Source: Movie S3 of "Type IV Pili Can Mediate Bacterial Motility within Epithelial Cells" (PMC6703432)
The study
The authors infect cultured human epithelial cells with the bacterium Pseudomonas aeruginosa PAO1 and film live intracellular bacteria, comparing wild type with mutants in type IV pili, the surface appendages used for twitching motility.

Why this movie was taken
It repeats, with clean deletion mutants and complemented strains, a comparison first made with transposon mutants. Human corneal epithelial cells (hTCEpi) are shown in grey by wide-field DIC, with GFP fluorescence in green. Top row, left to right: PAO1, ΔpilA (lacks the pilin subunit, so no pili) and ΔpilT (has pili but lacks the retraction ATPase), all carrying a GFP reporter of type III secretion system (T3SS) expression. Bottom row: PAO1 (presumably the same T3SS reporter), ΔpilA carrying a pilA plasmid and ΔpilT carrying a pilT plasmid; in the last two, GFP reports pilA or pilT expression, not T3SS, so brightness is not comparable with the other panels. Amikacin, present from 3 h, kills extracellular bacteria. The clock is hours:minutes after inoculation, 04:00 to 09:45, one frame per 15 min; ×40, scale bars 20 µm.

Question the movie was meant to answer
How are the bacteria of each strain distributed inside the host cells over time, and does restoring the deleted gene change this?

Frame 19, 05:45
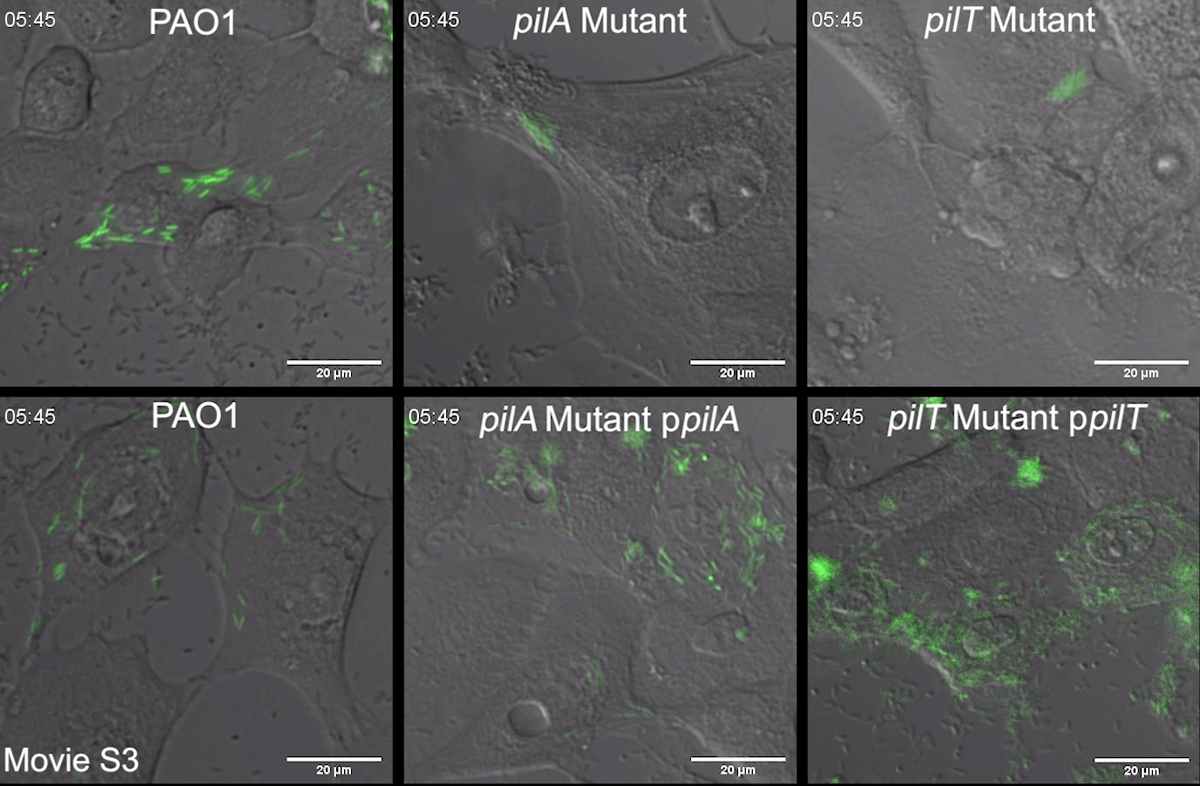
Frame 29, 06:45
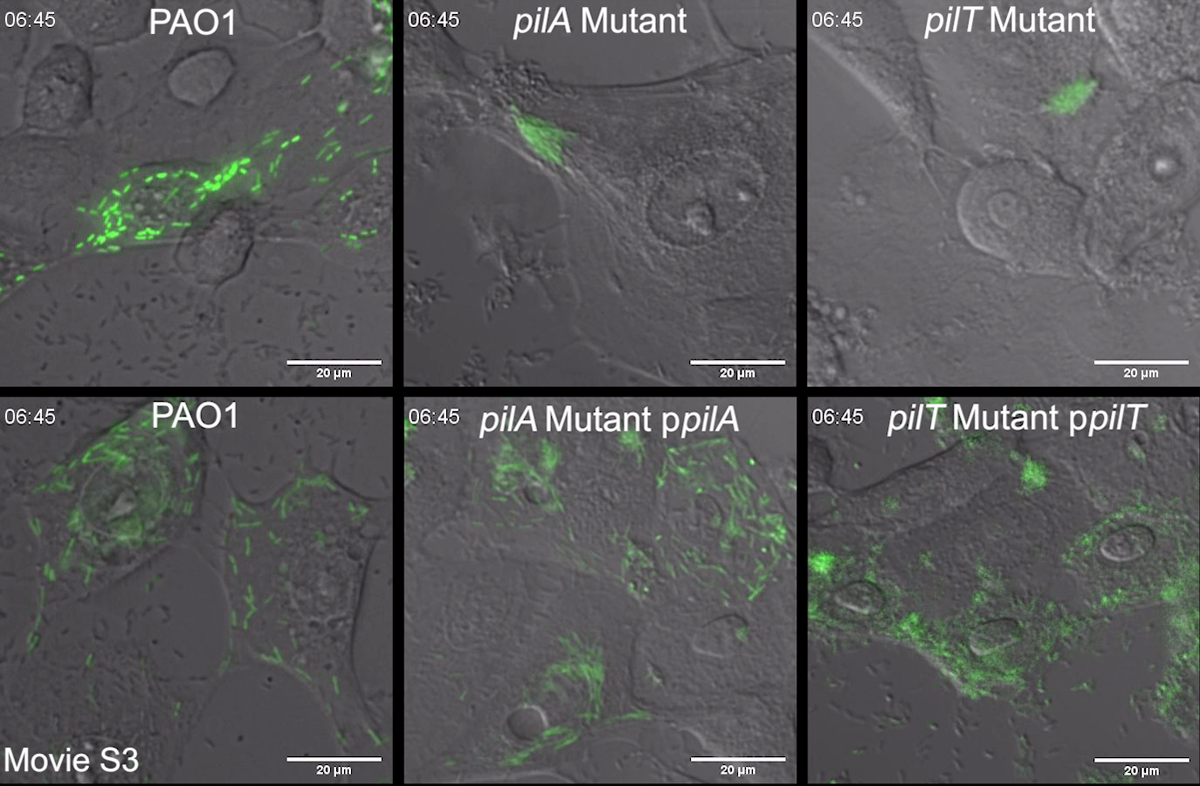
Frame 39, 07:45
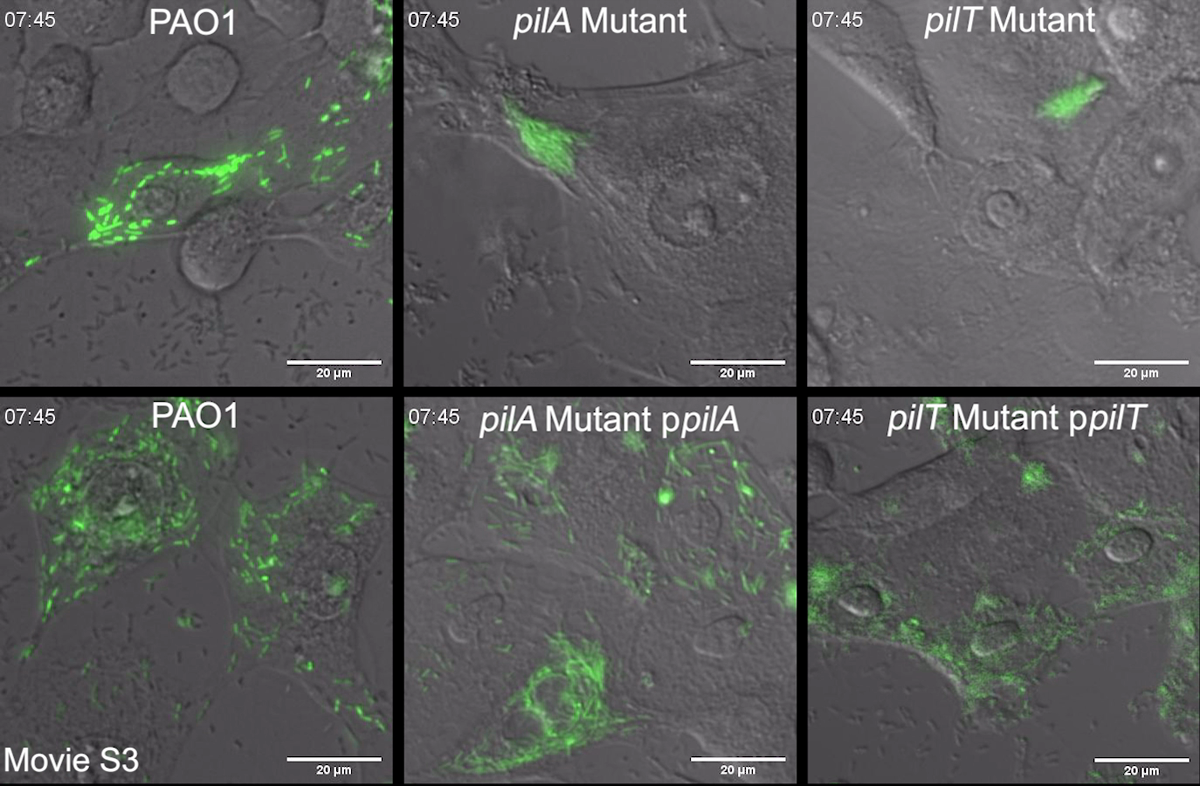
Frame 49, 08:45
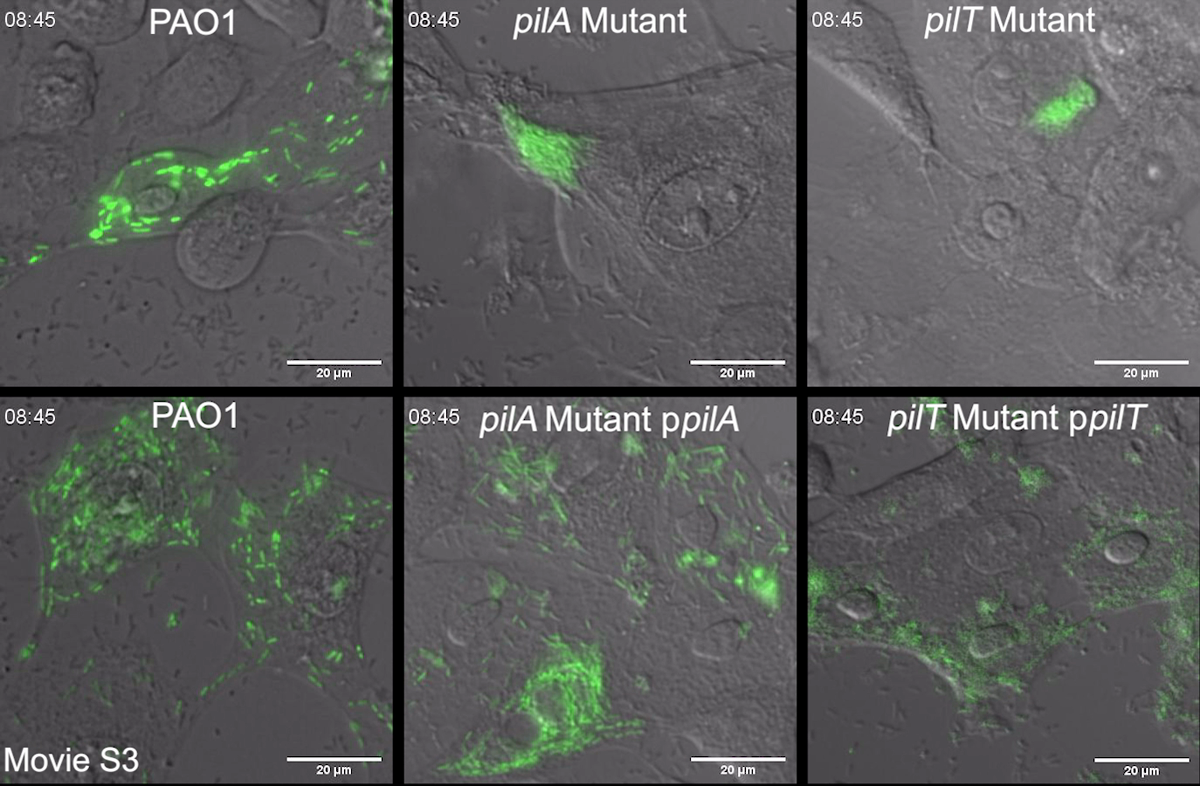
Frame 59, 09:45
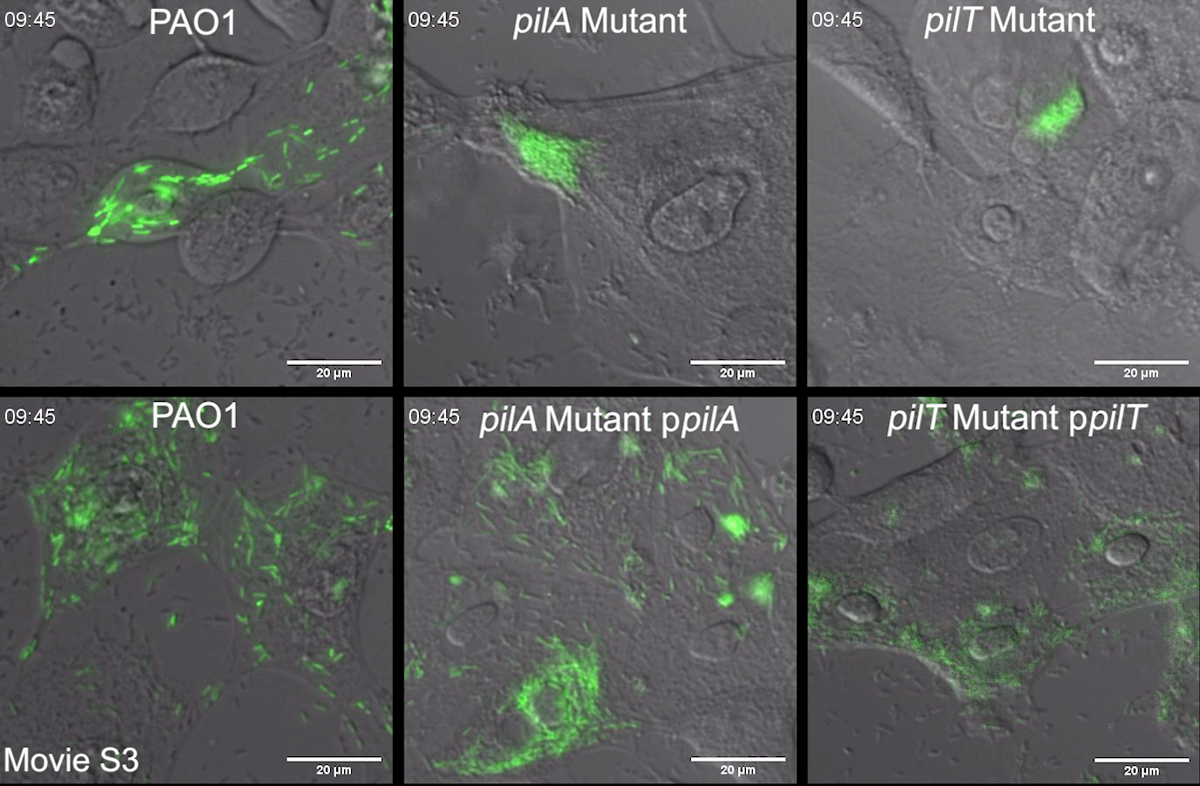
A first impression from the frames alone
Loose rods give way to bright compact bodies, some of which shift while another stays fixed. Seen: rods were spread through this cell until about 07:00. From 07:30 a few very bright bodies of about 3-5 µm appear, become more prominent, and change place between some frames, while loose rods become fewer. The rod-filled lower cell of the same panel does not do this, so strain and plasmid alone do not explain it. Inference: a late reversal from dispersed cytosolic life to compaction. It could be recapture in autophagosomes or vacuoles, pilus-mediated aggregation (PilA supplied from a plasmid could promote bundling), or rounding and death of bacteria. Host transport of a compartment would explain the movement; bacterial twitching as a group is another possibility.

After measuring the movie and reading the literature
Bright, shifting bacterial clumps in one infected cell
In one infected human cell, where bacteria with restored pili were already spread as single rods, a few bright clumps appeared about seven and a half hours after infection and were seen in different places from frame to frame, although most single rods stayed until the last image and what makes the clumps is untested.

Pseudomonas aeruginosa that can twitch spreads through the cytosol of corneal cells, whereas mutants that cannot twitch pile up in one place; that is the paper's message. The first reader noticed one cell in the complemented ΔpilA panel that seems to go the other way.

First, the limits. This is one cell, 1 of 3 measured regions of its panel, in one focal plane every 15 minutes, with no membrane, viability or depth information. Cause is untested.

The bodies themselves are real. Structures too wide for single rods are absent at 07:00-07:15 and present at 10 of 10 time points from 07:30 with a fixed threshold, though at only 6 of 10 with a stricter panel-normalised one. They reach 5.8 µm at 09:45. In 6 of 9 intervals the nearest earlier body lies 8-19 µm away, with drift below 0.9 µm and no focus jump. They may be moving, or disappearing and reforming; bodies do split and blur.

Several parts of the description do not hold. Loose-rod signal is nearly flat from 07:15 to 09:30 and falls clearly only in the last image. Smaller condensations came and went at 06:15-06:45. The large stationary body entered from the panel edge and need not belong to this cell. The lower cell also crosses an absolute threshold, because it is brighter; it lacks such bodies only in relative terms and by eye.

Are rods gathering? Between 07:15 and 09:30 bodies gained 37k units while loose signal lost 3k and the total gained 23k; only the final interval shows a visible exchange. Growth, import from another plane, or extracellular clumps are therefore open. I still favour reversible clustering of motile bacteria, at about 40%, because bodies change shape and place, the speeds needed are below published twitching speeds, and wild-type panels of the same movie show related patches: one spot twice in the lower panel, and shifting bright patches in the upper one that I cannot separate from crowding. Those same patches make the behaviour less special. The cell's nucleus appears to shrink from about 07:30, but similar nuclei in the complemented ΔpilT panel accompany dispersed bacteria.

The paper notes clusters in passing; the figures viewed show no complemented strain. Pilus-driven mobile clusters are known for gonococci outside cells, and stable vacuolar populations for this bacterium. None of the other movies repeats the event. It is a single-cell lead.

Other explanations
(a) Extracellular clumps or debris over the cell, about 20%. For: the fixed body entered from the panel edge; body signal rises with total and not at the expense of loose rods; bright stationary bodies exist in the ΔpilT ppilT panel from 04:00. Against: bodies lie within the cell outline at 10 of 10 time points. Needs z-stack.
(b) Bacteria confined and swimming in a vacuole or bleb, about 15%. For: rounded, blurred bodies; bleb swimming is described by the group. Against: no vacuole or bleb outline at the bodies in DIC; vacuolar niches in PMC9765609 are stable. Needs membrane marker.
(c) Xenophagic recapture or host transport, about 12%. For: large displacements. Against: bodies split and reappear far away; total GFP does not fall; PAO1 is reported to degrade microtubules in some cells. Needs LC3/galectin and depolymerisation.
(d) Host decline or bacterial rounding and death, about 9%. For: by eye this nucleus becomes smaller and sharper-edged from about 07:30 (not measured). Against: similar nuclei in the ΔpilT ppilT panel accompany dispersed bacteria; bodies exceed one rounded bacterium.
(e) PilA over-supply as sole cause, about 4%: two other regions with the same plasmid lack it; pilin level not measured per cell.

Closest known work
PMC6703432 (source, opened): nearest. Same movie; mentions clusters in passing and stationary aggregates for pilA/pilT mutants. What is left: clumps appearing late in a complemented cell already full of dispersed rods, at changing positions.
PMC9765609 (opened, keyword passages): stable vacuolar P. aeruginosa alongside cytosolic ones in corneal cells. Same: two populations in one cell. Differs: stable and vacuolar.
PMC4565587 (opened, keyword passages): dispersed Neisseria gonorrhoeae gather by type IV pili into colonies that move, merge and become immobile with size. Same: pilus-driven gathering. Differs: extracellular, on glass or plastic, other species.
PMC11960060 (abstract only): P. aeruginosa with raised pilA transcription is hyperpiliated yet still twitches; relevant to rival (e).
PMC4823020 (abstract only): Shigella septin cages and autophagy; relevant to rival (c).

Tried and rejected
Stage drift, focus jump and display scaling as the whole cause. Repeated images as movement evidence: only 24 distinct times used. Tracking one persistent body: abandoned, bodies split and vanish between images. Treating the fixed body as formed in this cell: rejected. My earlier reading that total GFP is roughly conserved, hence gathering: withdrawn, since bodies gain 37k while loose signal loses only 3k between 07:15 and 09:30. Using the normalised detector to contrast the non-twitching ΔpilA and ΔpilT panels: withdrawn, because there the aggregate itself sets the median. Positive check: the detector fires on visible clumps in upper PAO1 and in early ΔpilT ppilT. Other movies were judged by eye only.

